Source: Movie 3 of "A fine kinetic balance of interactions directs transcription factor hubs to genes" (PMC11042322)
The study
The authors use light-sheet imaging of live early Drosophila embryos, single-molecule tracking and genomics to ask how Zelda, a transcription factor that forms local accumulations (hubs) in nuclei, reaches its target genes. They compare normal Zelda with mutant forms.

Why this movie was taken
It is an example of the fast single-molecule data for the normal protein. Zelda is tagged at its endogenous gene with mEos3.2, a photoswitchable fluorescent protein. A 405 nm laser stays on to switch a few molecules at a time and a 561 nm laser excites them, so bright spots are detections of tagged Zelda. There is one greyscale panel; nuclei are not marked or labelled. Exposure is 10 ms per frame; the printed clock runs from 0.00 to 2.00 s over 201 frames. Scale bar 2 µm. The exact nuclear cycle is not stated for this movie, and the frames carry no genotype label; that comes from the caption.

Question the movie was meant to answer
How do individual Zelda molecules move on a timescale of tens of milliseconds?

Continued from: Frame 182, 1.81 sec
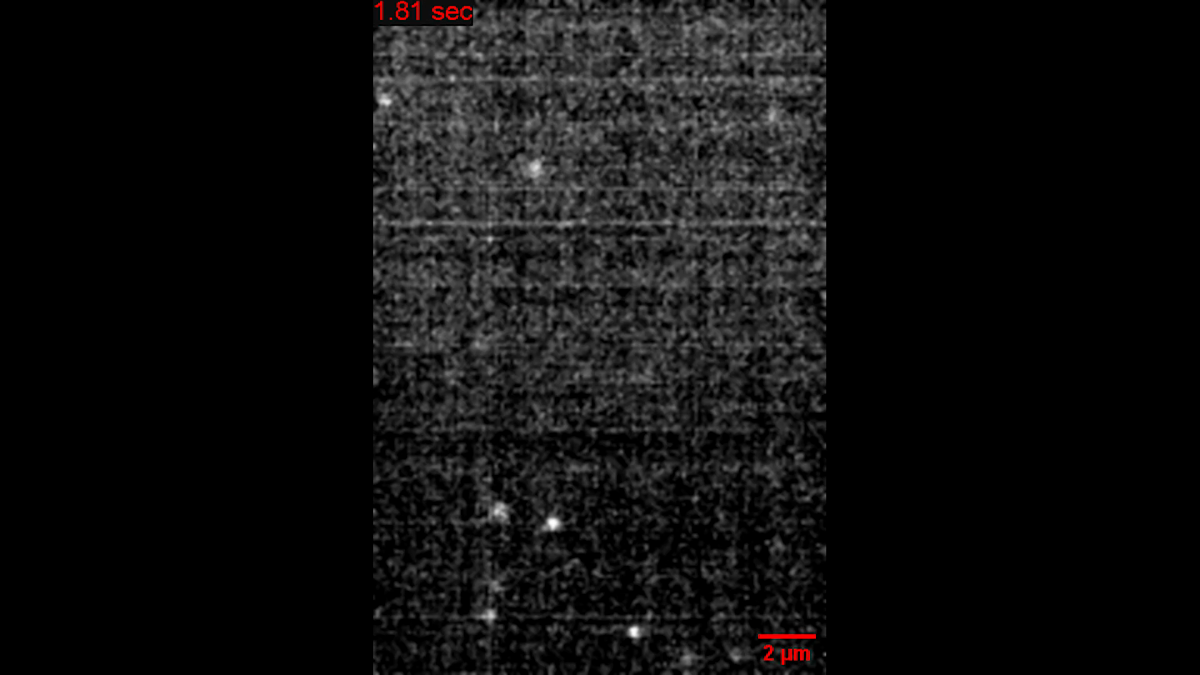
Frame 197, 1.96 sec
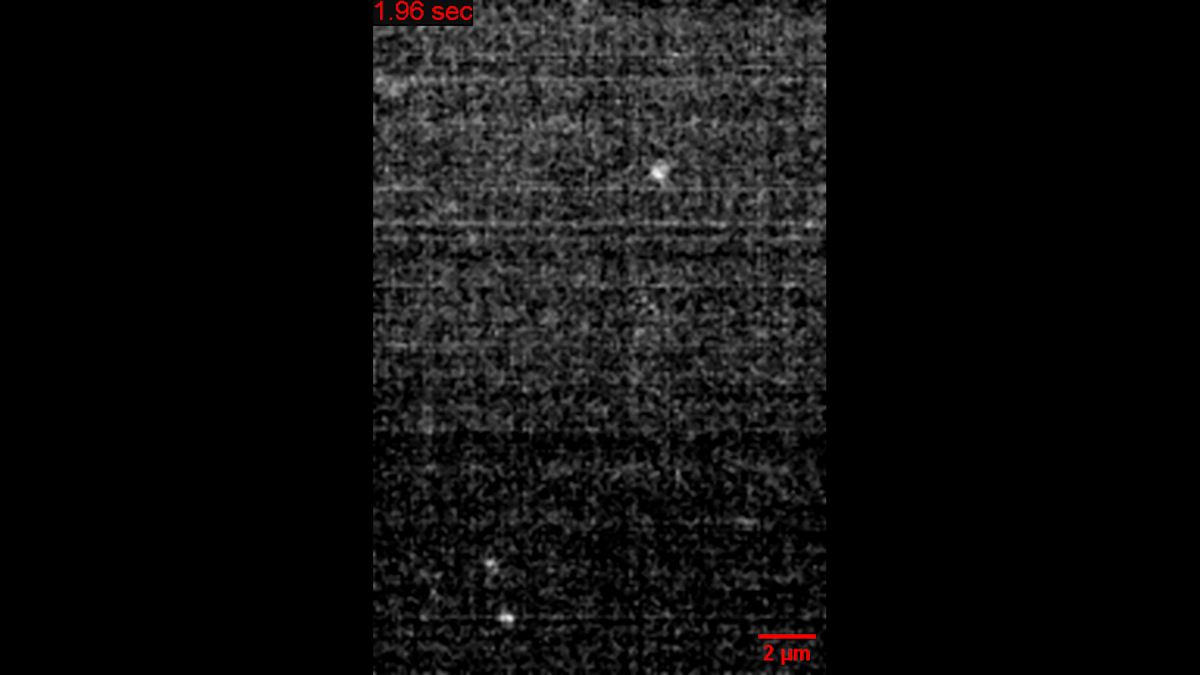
Zelda continues to pause and move on, and one newly detected molecule gives the best case for confinement here. Toward the top of the field, signal stays within about 0.3 µm from 1.88 to 1.96 s, nearly fading at 1.91 s and recovering in place, as expected for a blinking, chromatin-bound Zelda. It lies more than 3 µm from the upper-left molecule last seen at 1.86 s, so it is probably another protein. That earlier Zelda had shifted about 0.5 µm by 1.84 s and paused again, so its second contact was also brief.

In the lower pair, the right-hand Zelda moves about 0.6 µm, then both hold to 1.86 s. Both are lost by 1.88 s, more likely through bleaching, blinking or defocus than simultaneous release.

Central signals shift 0.3 to 1 µm between sightings, perhaps one searching Zelda or several. By 1.94 s two molecules near the bottom, about 1.9 µm apart, each hold within 0.1 µm for 20 ms, too briefly to establish binding or a hub.

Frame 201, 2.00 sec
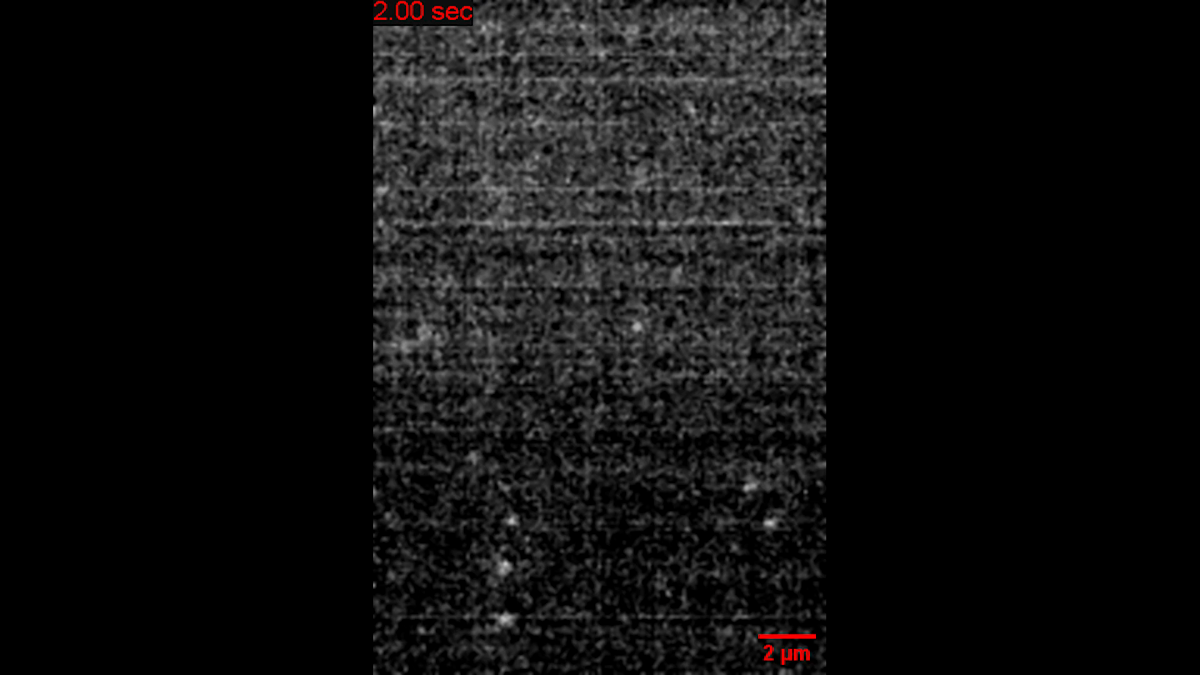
Zelda ends the movie still split between confined and searching molecules. The lower Zelda near the bottom stays within about 0.1 µm until 2.00 s, making its run roughly 60 ms and strengthening the case that it is chromatin-bound. Its partner is lost by 1.97 s, and the spot about 0.5 µm away at 2.00 s could be its return or another molecule.

At lower right, haze at 1.97 s gives way to a compact Zelda about 0.8 µm away that holds within 0.15 µm through 2.00 s, as if a searcher met chromatin. A second appears 1.4 µm from it, too far to suggest a shared hub. The confined Zelda toward the top vanishes, then a faint blur appears about 0.3 µm away at 1.98 s, perhaps release or defocus. Near the centre, signal recurs within about 0.3 µm.

Over two seconds, Zelda's motion ranges from near-fixed to steps approaching a micrometre per exposure. Bound fractions and residence times would need many tracks, and hubs or target genes cannot be identified here.

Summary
Zelda, a pioneer factor, must search early-embryo nuclei for its motifs between rapid divisions; other work shows local hubs and stable binding of about 5 to 6 s (PMC6307861), longer than this movie. Here 405 nm light reveals only a few Zelda-mEos3.2 molecules at a time, and the visible set turns over continually. At 0.00–0.07 s, one molecule of a close pair held within about 0.1 µm, probably on chromatin, while its partner stepped about 0.6 µm. At 0.32–0.35 s another moved 0.5–0.8 µm per exposure and blurred, as expected for free diffusion. Some probably changed state: from 0.49 to 0.56 s a central Zelda paused, moved and paused again, and from 0.87 to 0.95 s one at right stepped, held and stepped away. The longest bound-like run lasted about 200 ms (0.57–0.77 s), on the left, where signal had already come and gone at nearly the same place since the start. From 1.12 s, activity near the bottom mixed local wandering with pauses, with a clean hold at 1.70–1.77 s, and at 2.00 s confined molecules remained. Many disappearances were abrupt, so bleaching, blinking or defocus, rather than unbinding, probably ended many runs.

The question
Partly. Over tens of milliseconds, individual Zelda molecules range from nearly fixed (within 0.1–0.2 µm), through creeping at 0.1–0.4 µm per exposure, to fast steps of 0.5–0.8 µm with blurring. The clearest examples are 0.00–0.07 s (fixed beside mobile), 0.30–0.38 s (neighbours moving differently, against shared nuclear drift) and 0.57–0.77 s (long confinement). Switching within one molecule is likely at 0.49–0.56 s and 0.87–0.95 s but depends on identity. One short movie cannot give bound fractions, diffusion coefficients or residence times. With no DNA or hub marker, confinement cannot be assigned to motifs or hubs: the authors' companion 10 ms movie of the ZF5 mutant contains near-fixed runs of five or more exposures in a similar share (about 3% of runs in each), so such runs alone do not prove motif binding.

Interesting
1. Signal kept returning to one left-hand place, in spells at 0.00–0.05, 0.11–0.30, 0.39–0.44 and 0.57–0.77 s, within about 0.15 µm across each gap and shifting about 0.4 µm overall. Across the movie, about 13% of reappearing spots lay within 0.2 µm of one seen 50–150 ms before, against 1–4% at longer delays, and the ZF5 movie shows the same excess. Blinking of slow or bound Zelda is likeliest; successive visits to a shared site are possible. Confidence is moderate for the returns, low to moderate for the cause. Blinking measured in fixed embryos, plus a second-colour Zelda hub label, could separate them.

2. Some molecules creep: at lower right, one covered about 0.9 µm in 50 ms (0.51–0.56 s), and another over 1 µm in about 100 ms (0.82–0.93 s), too far for chromatin motion alone yet slower than free diffusion. This could reflect weak, repeated contacts or hub retention. Confidence is moderate for the motion, low for the cause. Many tracks, compared with DNA-binding and disordered-region mutants, would test it.

3. Detections concentrate at lower left throughout: about 30% of spots fall in a patch of about 5 µm, 8% of the field. One in-focus nucleus probably explains this. The background is not brighter there, which argues against stronger illumination, though focus could contribute. Confidence is moderate. A histone marker would decide.

